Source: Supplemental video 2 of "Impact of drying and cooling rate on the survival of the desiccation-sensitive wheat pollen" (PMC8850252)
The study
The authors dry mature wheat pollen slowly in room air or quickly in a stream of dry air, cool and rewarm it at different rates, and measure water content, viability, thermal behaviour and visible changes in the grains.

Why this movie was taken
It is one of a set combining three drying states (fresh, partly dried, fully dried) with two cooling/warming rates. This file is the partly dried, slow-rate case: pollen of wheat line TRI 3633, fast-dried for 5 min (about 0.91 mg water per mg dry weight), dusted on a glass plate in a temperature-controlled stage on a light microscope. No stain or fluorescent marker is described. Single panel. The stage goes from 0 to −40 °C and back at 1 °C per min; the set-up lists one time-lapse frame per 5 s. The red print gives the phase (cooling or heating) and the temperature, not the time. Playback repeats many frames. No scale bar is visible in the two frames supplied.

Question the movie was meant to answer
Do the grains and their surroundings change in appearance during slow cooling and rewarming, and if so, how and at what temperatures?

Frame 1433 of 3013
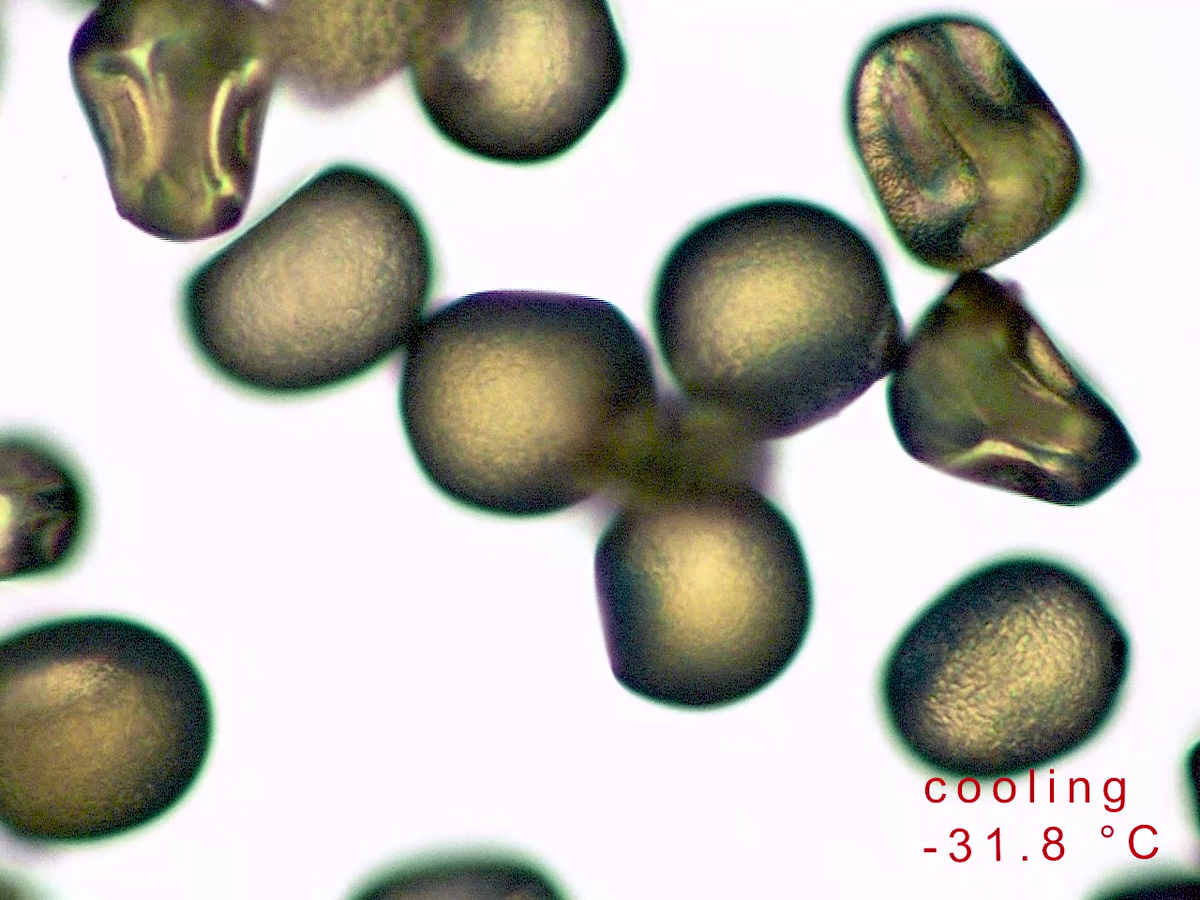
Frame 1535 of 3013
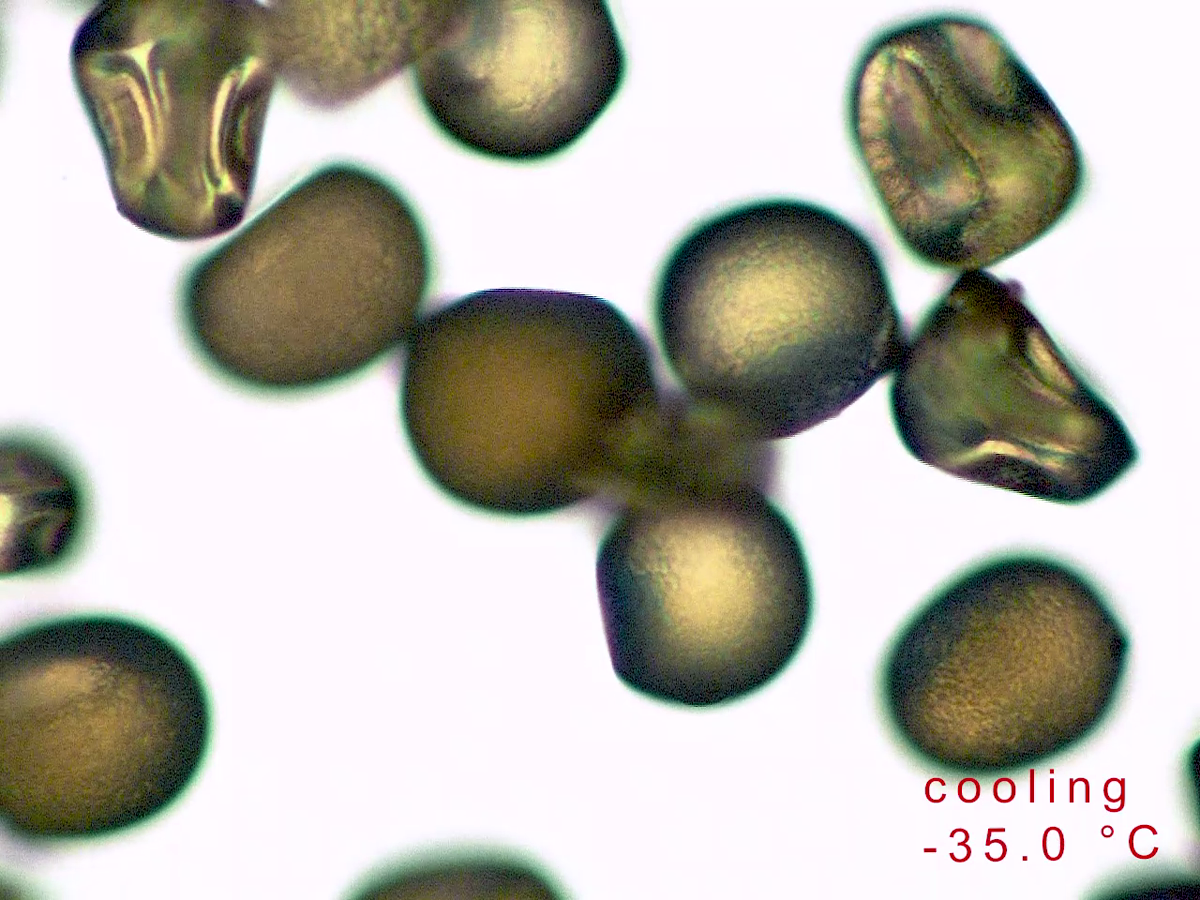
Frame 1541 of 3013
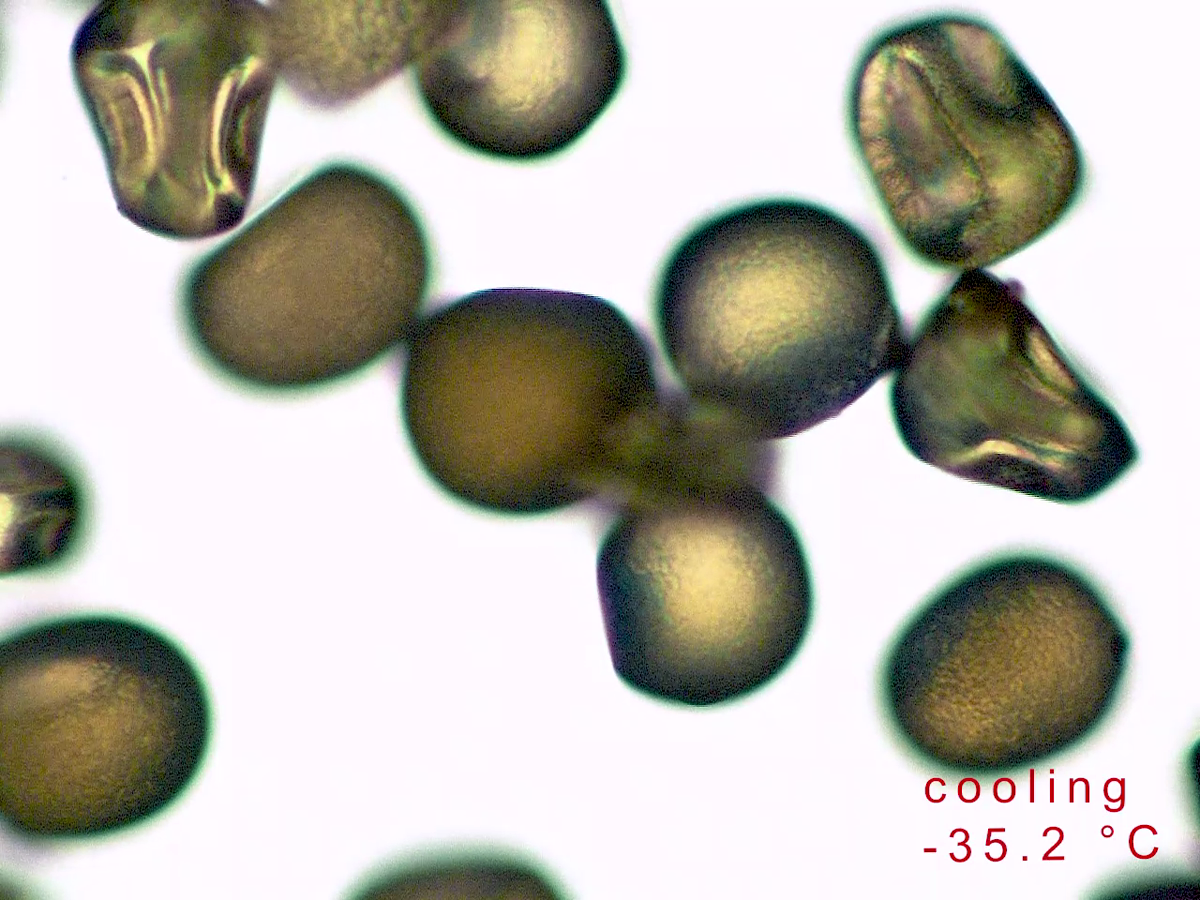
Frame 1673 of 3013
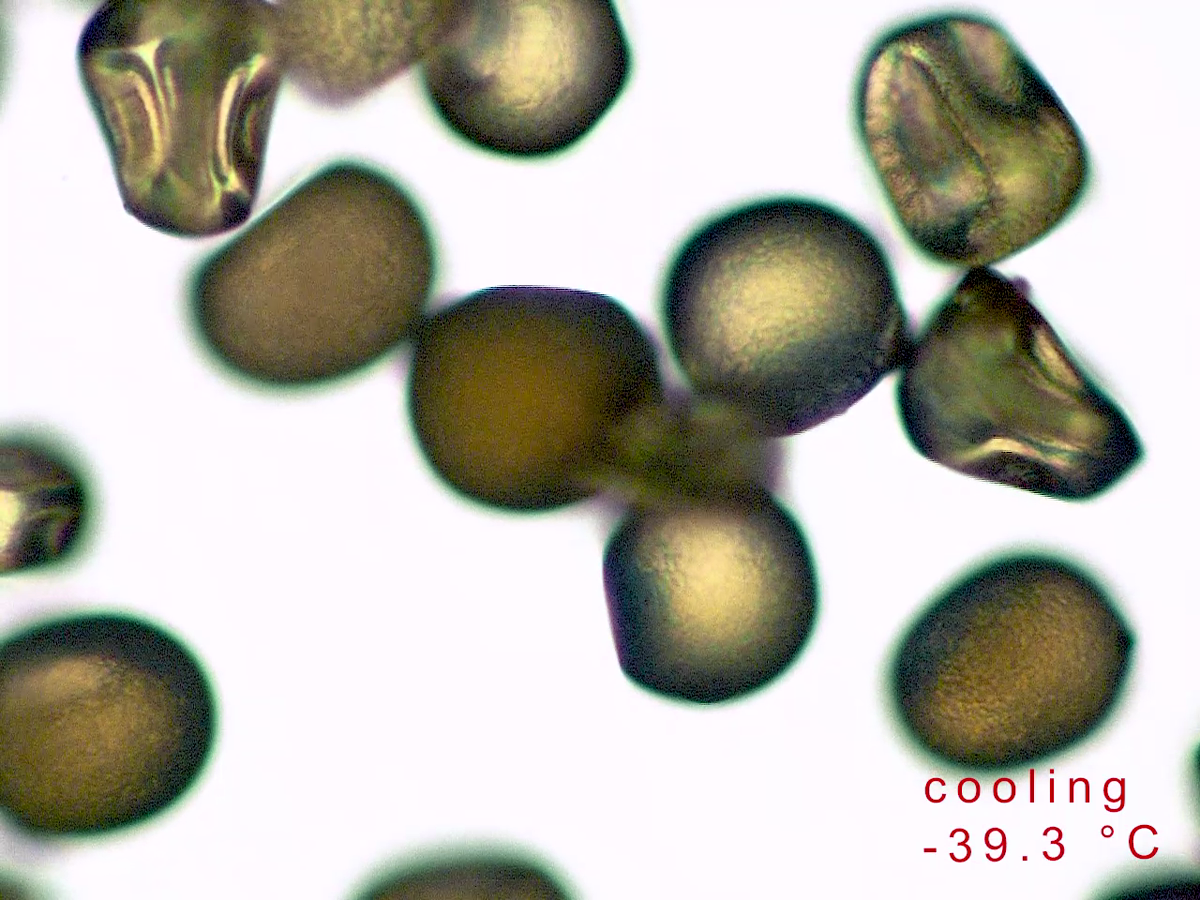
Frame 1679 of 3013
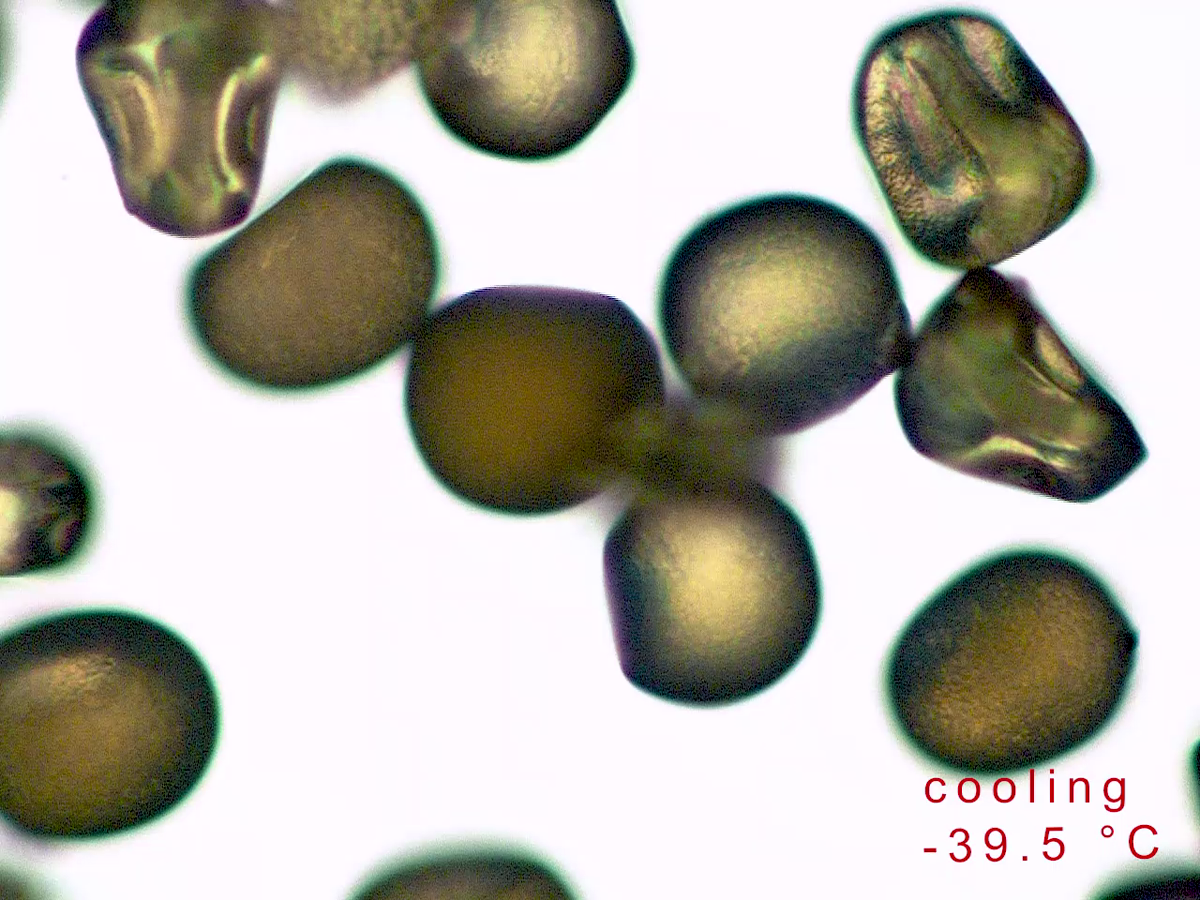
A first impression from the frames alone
Grains from one drying batch split into four that freeze within a narrow 2.5 °C window and three that never visibly freeze down to −40 °C. Seen: four grains darken between −31.5 and −33.8 °C, while three stay bright through a further 6 °C of cooling, the hold and rewarming. The bright grains later dent further, so they still held water that could leave. Inference: the mean water content may hide two states, one wet enough or nucleator-bearing enough to freeze and another that stays supercooled, viscous or largely without freezable water. If the non-freezers survive, selecting them would matter more than the batch average.

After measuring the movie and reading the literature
Some partly dried wheat pollen stays clear at −40 °C
In one field of partly dried wheat pollen, four of seven rounded grains suddenly darkened while cooling, as freezing cells do, and three stayed clear to −40 °C, probably because cooling stopped before those grains would have frozen.

The tests that would settle the cause are missing: nobody measured water in single grains, cooled the clear grains below −40 °C, looked for hidden ice or scored single-grain survival. What follows is an observation with a likely but untested explanation.

The observation is sound. In the slow movie of partly dried wheat pollen, four of seven rounded grains darken abruptly, at about −31.6, −32.7, −33.1 and −33.7 °C. Three stay clear through the −40 °C hold and dent on rewarming. Background brightness does not change. A blurred edge grain may be a fifth freezer.

Mixed darkening recurs, but the narrow window does not. In fresh pollen cooled slowly, 12 of 14 tracked grains darken between −33.0 and −39.2 °C. In flash-dried pollen cooled fast, 33 of 47 darken, one by one, in the hold or afterwards. Fully dried pollen shows no reversible darkening, though one of those two movies is disturbed by field and focus shifts.

Are the clear grains drier? The evidence is mixed. In the fast movie 31 of 34 smooth grains darken against 2 of 13 dented ones, and the difference holds in both halves of the field. But I labelled shapes knowing the outcome. An objective asymmetry score separates the groups only weakly (AUC 0.72, and 0.56 in the left half), and three smooth grains stay clear with scores no higher than those of freezers. Dented or dimpled fresh grains can freeze. In the main movie, creased grains froze while rounder ones did not.

The source's own calorimetry offers the simplest account. Its supplementary thermogram for pollen dried five minutes shows a broad freezing peak near −42 °C, with longer drying pushing it to −50 °C or below. The movie stops at −40 °C, so clear grains are probably a cut-off tail and not a group that never freezes. Against this, the trace is one selected bulk sample of another wheat line, and the four events here are warmer than that peak and followed by a silent 6 °C. Chance nucleation, rare nucleators or two real water states remain possible.

The paper shows clear grains in Fig. 4b but, in the passages read, does not count them. Its mean for partly dried pollen, −38.0 ± 0.8 °C, is about 4–6 °C colder than every event here. Batch viability after slow cycling is a few per cent and germination near zero, so most clear grains probably do not survive, if this field is typical. Mouse zygotes also freeze in part within one preparation. What remains new is the grain count, so the interest is low.

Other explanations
These overlap with the best reading and share the remaining 30%. (1) Two distinct water states in one batch, the finder's idea, about 12%. For: the silent 6 °C after the last event. Against: only 7 grains; clear grains plump; source DSC needs no second state. (2) Chance nucleation among otherwise identical grains, or rare nucleators in some, about 13%. For: broad fresh onsets; in flash-dried fast cooling, grains darken one by one during the hold, reliable onsets frames 1251–1601 (values near 1636 coincide with the fade to a caption and are not trusted). Three smooth grains there stay clear beside dark neighbours. Against: association with dented shape within both halves of the field. (3) Local temperature or frost contact, about 4%. In the main movie freezing does not jump between touching grains at once: the centre grain freezes about 1 °C after its neighbour. In the fast movie clear grains do cluster on the right, so position matters there. (4) Ice present but not scattering light in clear grains, about 1%, untestable here; the paper itself says the cause of darkening is not fully understood.

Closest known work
Nearest: PMC8850252 (source, opened): same movies, mean darkening temperatures, and bulk DSC with freezing moving below −40 °C on drying; what is left as new is only the count of grains that stay clear. PMC5042431 (opened, passages): mouse zygotes, none darken at 0.5 °C/min and 24% at 2 °C/min, so mixed freezing in one preparation is known; differs in cell type, medium and external ice. PMC11174463 (opened, passages): potato pollen samples classed glassy, transient or frozen by water content; between samples, not grains. PMC6987437 (opened by keyword; only reference-list hits, nothing used).

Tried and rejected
Exposure artefact: rejected, background constant. Grain size as predictor: dropped, outlines contaminated. Automatic segmentation of the fast movie: 32 regions, some misplaced, final brightness ratios 0.31–1.54 without a clean gap; replaced by hand points. One of 35 hand points left the frame and was removed (31/34). Dentedness as a reliable predictor: weakened by the objective score and by dented fresh grains that froze. Narrow window as general: rejected. My earlier reading that clear grains are below the water content that can freeze: withdrawn in favour of the −40 °C cut-off after viewing Fig. S2.

